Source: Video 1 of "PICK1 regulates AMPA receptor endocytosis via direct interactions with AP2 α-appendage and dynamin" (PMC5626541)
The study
The authors ask whether PICK1, a PDZ and BAR domain protein that binds the AMPA receptor subunit GluA2, has a part in clathrin-mediated endocytosis. They use cultured rat neurons, binding assays and non-neuronal cells.

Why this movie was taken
It belongs to the tests in mouse embryonic fibroblasts in which all three dynamin genes were deleted by 4-hydroxytamoxifen. Without dynamin, clathrin-coated vesicles cannot pinch off, so coated pits persist with long necks, which helps in studying which proteins are found there. A living cell expresses wild-type PICK1 tagged with GFP (green) and endophilin-A2 tagged with a red protein (mCherry in the frame label; the text also says mRFP). Endophilin-A2 is used as a marker of coated-pit necks. Spinning-disk confocal imaging, 60x objective. The main view shows a cell; the panel at lower right appears to enlarge the boxed region. No clock or scale bar is printed; frame interval and total time are not stated.

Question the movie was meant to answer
Where is PICK1 relative to endophilin-A2 in cells without dynamin, and does this change over time?

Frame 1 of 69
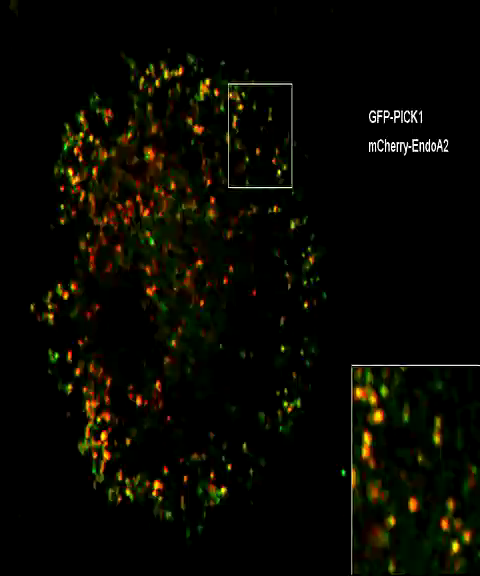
This fibroblast is trying to take up membrane through clathrin-coated pits but, lacking dynamin, cannot cut them free, so pits probably sit stalled at its surface on long necks. In normal cells, clathrin and adaptors bend the membrane into a bud, BAR-domain proteins such as endophilin bind the narrowing neck, and dynamin constricts and severs it within about a minute or two. Earlier work on dynamin-null fibroblasts showed that endophilin gathers on the persistent, actin-supported necks, which makes endophilin-A2 a useful marker here. PICK1 also has a membrane-binding BAR domain, and its PDZ domain binds GluA2; the experiment asks whether PICK1 joins these arrested pits, and whether it stays.

At the start, both proteins are already concentrated in many small puncta across the cell, and most puncta in the enlarged edge region contain both. Their proportions vary: PICK1 is relatively stronger in many puncta near the cell margin, endophilin-A2 in many farther inside, and a few appear to carry mainly one. This could reflect different stages of pit maturation or different membrane compartments. The overlap places the proteins within the same optically unresolved spot; it cannot show that they touch, or that PICK1 is on the neck itself.

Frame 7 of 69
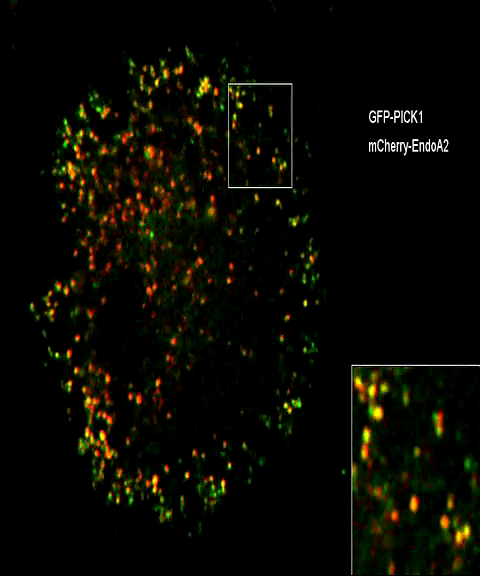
The stalled structures are holding both proteins together: most bright puncta in the enlarged edge region, including the pair along its inner side and the solitary one lower down, stay nearly in place from frame to frame and keep both PICK1 and endophilin-A2. That is what arrested pits would do if they remain attached to the surface, whereas freed vesicles would be expected to travel or vanish. The small jitter may be necks flexing or being tugged by actin. Individual PICK1 molecules could still be exchanging, since a steady punctum shows only that binding and release balance.

The composition is not completely fixed. One punctum low in the enlarged region carries both proteins at first, then from about the third frame is dominated by endophilin-A2 and remains so, perhaps because PICK1 left or endophilin accumulated. The broader pattern, with relatively more PICK1 toward the margin, persists. Without a known frame interval, these lifetimes cannot yet be compared with normal pit turnover.

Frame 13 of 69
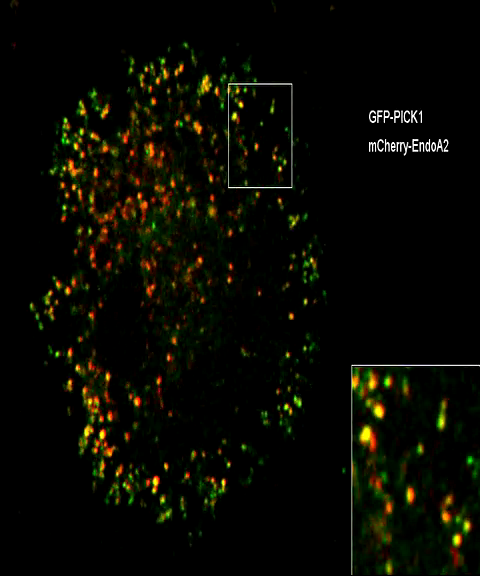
Both proteins remain on persistent structures, but some of these structures are being remodelled. The pair of puncta along the inner side of the enlarged region draws together into one bright spot within about one frame. That spot keeps PICK1 and endophilin-A2, then gains an endophilin-rich shoulder by the end. Two neighbouring pits may have been pulled together, perhaps by actin, or their membranes may have joined; at this resolution, closeness cannot be told from fusion.

Nearer the margin, a short structure carrying both proteins becomes a thin streak over the last few frames, with PICK1 increasingly prominent along it. It could be a neck or tubule drawn out in the focal plane, or two close pits. If it is a tubule, PICK1 may be binding its curved membrane, but movement between exposures of the two markers could also offset them. The solitary punctum below still holds both proteins, so stable association remains the main pattern.

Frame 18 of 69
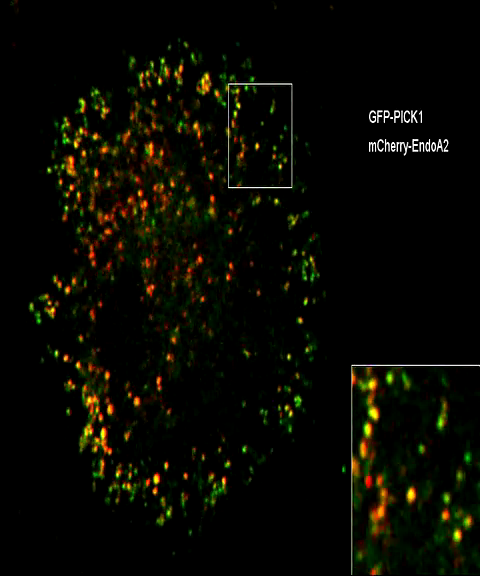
The cluster along the inner side of the enlarged region is coming apart, and its pieces differ in composition. The bright spot and its endophilin-rich shoulder first stretch, then resolve over about four frames into a short row: a punctum with strong PICK1 and endophilin-A2 at one end, a more endophilin-rich one next to it, and one dominated by endophilin-A2 farthest away. This weakens the idea that the earlier pair simply fused, and favours separate, tethered pits being pushed together and apart, probably by actin. A tubule breaking into pieces is also possible, since other fission mechanisms can work without dynamin.

The streak nearer the margin keeps its shape and both proteins throughout, with PICK1 often strongest at one end. That persistence makes a motion offset less likely, so it may be a stable tubule or two fixed neighbours. The solitary punctum still holds both proteins; its changing balance looks like fluctuation rather than loss.

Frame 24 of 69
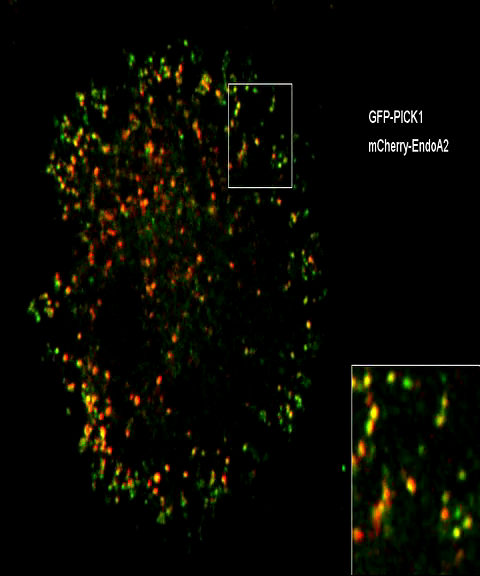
One endophilin-A2-dominated structure behaves as if it is mobile rather than anchored like its neighbours. The last member of the row along the inner side of the enlarged region appears to leave it, passes beside the neighbouring cluster, and comes to rest beyond it within about three frames, then hardly moves. It carries little PICK1 throughout, so it may be a detached carrier or an endosome transported through the cytoplasm, or a pit dragged on a long tether. This weakens the earlier idea that the whole row was tethered pits.

The cluster it passes briefly opens into separate arms, then draws together into an endophilin-rich streak over the last three frames. Actin-driven rearrangement of neighbouring pits or tubule extension could explain this.

By contrast, the streak nearer the margin stays in place with both proteins, and so does the solitary punctum until frame 24, when it shifts abruptly by most of its own width. Both markers move together, so PICK1-containing structures can be displaced too, and one endophilin-rich traveller cannot make PICK1 a sign of anchoring.

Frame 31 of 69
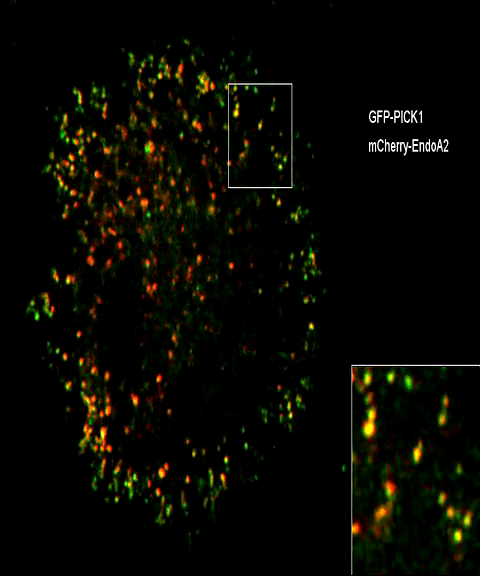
Two endophilin-rich structures move to neighbours and become single, unresolved spots containing both proteins, so some structures here gain PICK1 signal by meeting other structures, not necessarily by recruiting it from the cytosol.

The solitary punctum, which had just begun to shift, moves to a faint PICK1 spot, mostly within one frame and complete by frame 27. Its two markers look pulled apart on the way, with endophilin-A2 ahead, but their summed amounts hardly change, so this probably reflects movement between the two exposures. On arrival PICK1 rises by roughly half while endophilin-A2 stays similar, then part of that gain is lost by frame 31. Separately, an endophilin-dominated punctum on the inner side hardly moves at first, then joins the lower member of the PICK1-containing pair over about three frames, leaving a brighter spot.

Actin may be gathering tethered pits, or mobile endosomes may be docking or fusing; the images cannot separate these. The nearby cluster only stretches and separates again, while the streak nearer the margin persists with both proteins.

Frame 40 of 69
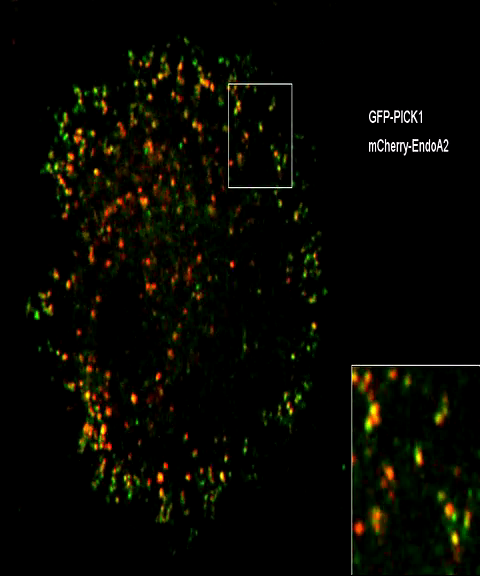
Composition is changing within structures that stay put, which movement or merging does not easily explain. In the enlarged region, a punctum near the top tips from PICK1-rich to endophilin-rich at frame 33 as endophilin-A2 rises; PICK1 falls only from about frame 37, so early arrival of endophilin did not require PICK1 to leave. A faint, PICK1-rich spot in the lower half toward the margin makes the same switch within about two frames. GFP bleaching alone is unlikely: the isolated central punctum swings toward endophilin and back to clear PICK1, and the marginal streak keeps both proteins. Two examples cannot establish an order of recruitment.

On the upper inner side, the endophilin-rich punctum that had joined the PICK1-containing pair is seen again by frame 34, lying between the pair's members with less PICK1 than either. It had therefore not mixed fully with them; close tethered neighbours now fit better than fusion.

Below, another endophilin-rich punctum draws away from a cluster. A thin, endophilin-rich link spans the widening gap, then looks beaded by the end. This may be a tubule under tension, possibly breaking up, or a row of tethered pits spreading; a membrane connection is not proven.

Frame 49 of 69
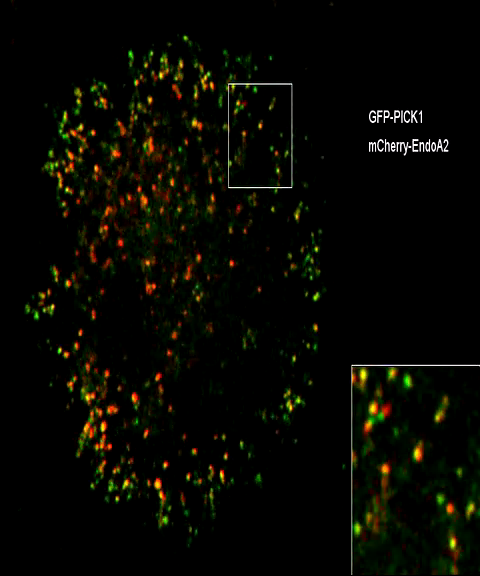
Composition at these sites also shifts toward PICK1, so the earlier swap of PICK1 for endophilin-A2 does not look like a one-way maturation step. The faint marginal spot that had turned endophilin-rich is PICK1-rich again by about frame 47, without moving. Near the top of the enlarged region, a stationary punctum that had fallen to an even mix recovers a clear PICK1 excess from frame 42. At the inner edge, the endophilin-dominated structure that had travelled there earlier loses over half its endophilin-A2 and gains PICK1, becoming PICK1-rich by frame 47, though a different structure may have replaced it. Both proteins probably bind and release while the membrane persists.

The cluster on the upper inner side only reshapes for most of the interval, then opens at frame 49. Each marker shows the same three members, with PICK1 lying nearer their former positions. The apparent endophilin-rich and PICK1-rich pieces therefore probably reflect movement between exposures, and each member carries both proteins.

Below it, the compact cluster fades into thin strands, with an endophilin-rich streak reaching toward the punctum above. This weakens the idea that the link was breaking up and fits a tubule being stretched, perhaps by actin. The marginal streak and central punctum keep both proteins.

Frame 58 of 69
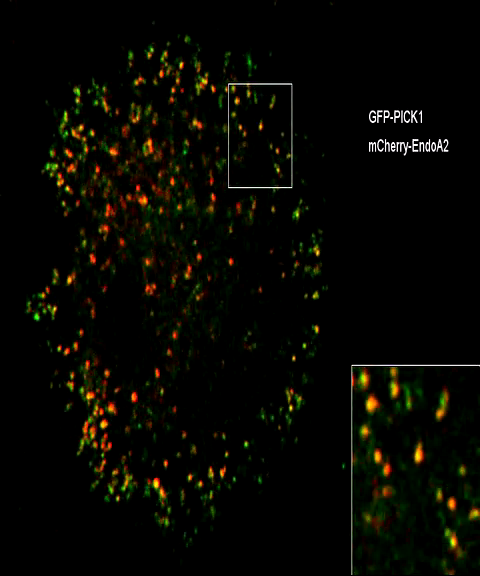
Strands that looked like a stretching tubule are reorganising into discrete puncta. Along the inner side of the enlarged region, the endophilin-rich streak shortens into a rod by about frame 53, then separates into two compact spots carrying both proteins, with a weaker endophilin-rich spot below by the end. This revives the possibility of breakup that I had played down: the tubule may have beaded or been cut without dynamin, or tethered pits may have become resolvable.

The three members of the cluster above have separated by frame 51, each with both proteins. One moves to the top spot within about two frames and stays beside it, richer in endophilin-A2. Another settles lower down with a nearly even mix at frame 53 and is relatively richer in endophilin-A2 by frame 58.

PICK1's hold is not permanent: the PICK1-rich spot at the inner edge is lost from its site at frame 56, and the PICK1-rich punctum near the top stretches and fades over the last few frames without a clear gain of endophilin-A2. PICK1 may be dissociating, or the membranes may be moving or leaving focus. The faint marginal spot swings to endophilin-A2 at frames 54–56 and back. The marginal streak and central punctum keep both proteins.

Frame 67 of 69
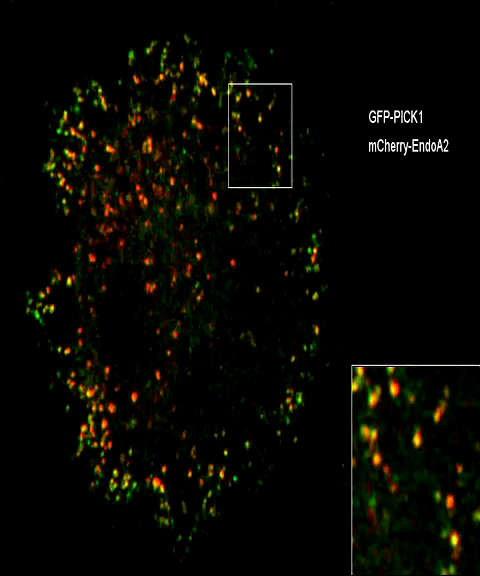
The endophilin-rich membrane along the inner side of the enlarged region is reorganising again, and the break-up I favoured last time looks incomplete. The two compact spots and the weaker one below remain a row until about frame 62, when the middle spot begins to join the upper one; by frame 64 they form one two-lobed spot with both proteins and a narrow, endophilin-rich tail. At frame 65 this spot stretches toward the punctum above, and at frame 66 a spot with both proteins lies beside that punctum while a single spot is left at the top of the row. One member has probably crossed the gap, and at frame 67 a faint endophilin-rich strand still spans it. A tubule under tension, or close pits moved along actin, would fit.

Nearer the margin, the faint spot that has swung both ways before tips again, from PICK1-rich to mixed at frame 64 and endophilin-rich by frame 67, without obvious movement. A punctum near the top of the inner side instead elongates from frame 61, with both proteins along it. The fading PICK1-rich punctum briefly brightens, so its earlier loss was not complete. The central punctum and marginal streak still hold both proteins, so long-lived association coexists with changing composition.

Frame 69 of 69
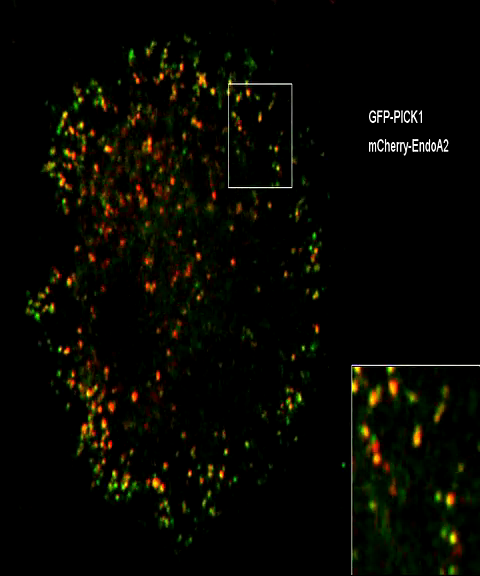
The spot that had crossed to the upper punctum appears to come back, which supports a continuous tubule or an actin track linking these sites. It holds beside that punctum through frame 68; at frame 69 it is gone from there and a spot abuts the top of the row. Its endophilin-A2 lies nearest the row and its PICK1 just behind, as expected if it moved between the two exposures, so it probably still carries both proteins. Sliding along the strand or retraction of the tubule would explain this, though a new spot could have formed there.

The marginal streak stays split into two segments, both containing PICK1 and endophilin-A2. It had looked two-lobed at moments before, for example at frames 8 and 31, so two neighbouring pits seem as likely as one stable tubule. The faint marginal spot dims to a weak mixed signal in the last frame alone, too brief to call another reversal.

The central punctum still holds both proteins. Over the movie, PICK1 shares many long-lived sites with endophilin-A2, in changing proportions; placing it on necks needs finer resolution.

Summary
In this fibroblast, coated pits can bud but, without dynamin, should stall on long necks, where endophilin-A2 is known to gather from earlier work. PICK1 also has a BAR domain that could bind such curved membrane. From frame 1, about four in five puncta across the cell contain both proteins, with relatively more PICK1 near the margin and more endophilin-A2 farther inside; this pattern lasts to frame 69. In the enlarged edge region, the central punctum and a marginal streak hold both proteins almost throughout, as arrested pits would. The central punctum still jumped to a faint PICK1 spot in frames 24–27, and the streak was at times two-lobed and clearly split from frame 66.

Elsewhere, structures were mobile or remodelled. A row resolved by frame 18 and lost an endophilin-rich spot by frame 24; a merged spot resolved again by frame 34; strands became discrete puncta between frames 49 and 58; and one spot crossed to a neighbour at frame 66 and returned at frame 69. Actin pulling on pits or tubules is a probable cause. Composition shifted both ways at several stationary sites after frame 31.

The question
Partly answered. PICK1 overlaps endophilin-A2 at many puncta from the first frame to the last, most clearly in the central punctum and marginal streak (frames 1, 18, 31, 58 and 69). The overlap is neither complete nor fixed: proportions differ across the cell, some structures carry mainly one protein, and local balance shifts, toward endophilin-A2 in frames 33–40 and toward PICK1 in frames 42–49. No large cell-wide gain or loss is evident: the correlation between the two signals is 0.81 at the start and 0.77 at the end. The movie cannot show that PICK1 is on necks, binds endophilin-A2 or acts in endocytosis, because it lacks a clathrin marker, sufficient resolution and a dynamin-containing control. A companion movie does show wild-type PICK1 at most clathrin light chain puncta, while another shows a DD-AA form gathered mainly beside the nucleus and on fewer of them; this supports an association with clathrin sites, but not a position on necks. Without a frame interval, lifetimes remain unknown.

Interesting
1. PICK1 is relatively richer at the margin and endophilin-A2 farther inside (frames 1–69). Pits may differ with membrane tension or lipids, or inner puncta may be endosomes. Some PICK1 sites may not be coated pits at all, since PICK1 also acts in clathrin- and dynamin-independent uptake (PMC5943408). I am confident of the pattern, not its cause. TIRF imaging with clathrin and endosome markers, plus swapped fluorescent tags, would test this.

2. The PICK1-to-endophilin ratio shifts both ways at nearly stationary sites (frames 32–67). One faint marginal spot turns endophilin-rich at about frames 34, 54 and 64, and PICK1-rich again in between. The proteins may exchange on a persistent membrane, perhaps competing for it. Confidence is moderate, since focus changes or unresolved neighbours could mimic this. Moving spots cannot be used: their two markers separate along the path (frames 25, 49 and 69), probably because the exposures are not simultaneous. Simultaneous two-colour imaging, FRAP and a PICK1 BAR-domain mutant would help.

3. Endophilin-rich strands stretch, become beaded or separate into puncta, and partly rejoin (frames 32–69). Tubules may be pulled or cut without dynamin, or tethered pits may be rearranged. I am confident of the reorganisation, but not that fission occurred. Correlative electron microscopy, a surface-accessibility assay and acute actin inhibition would separate these.

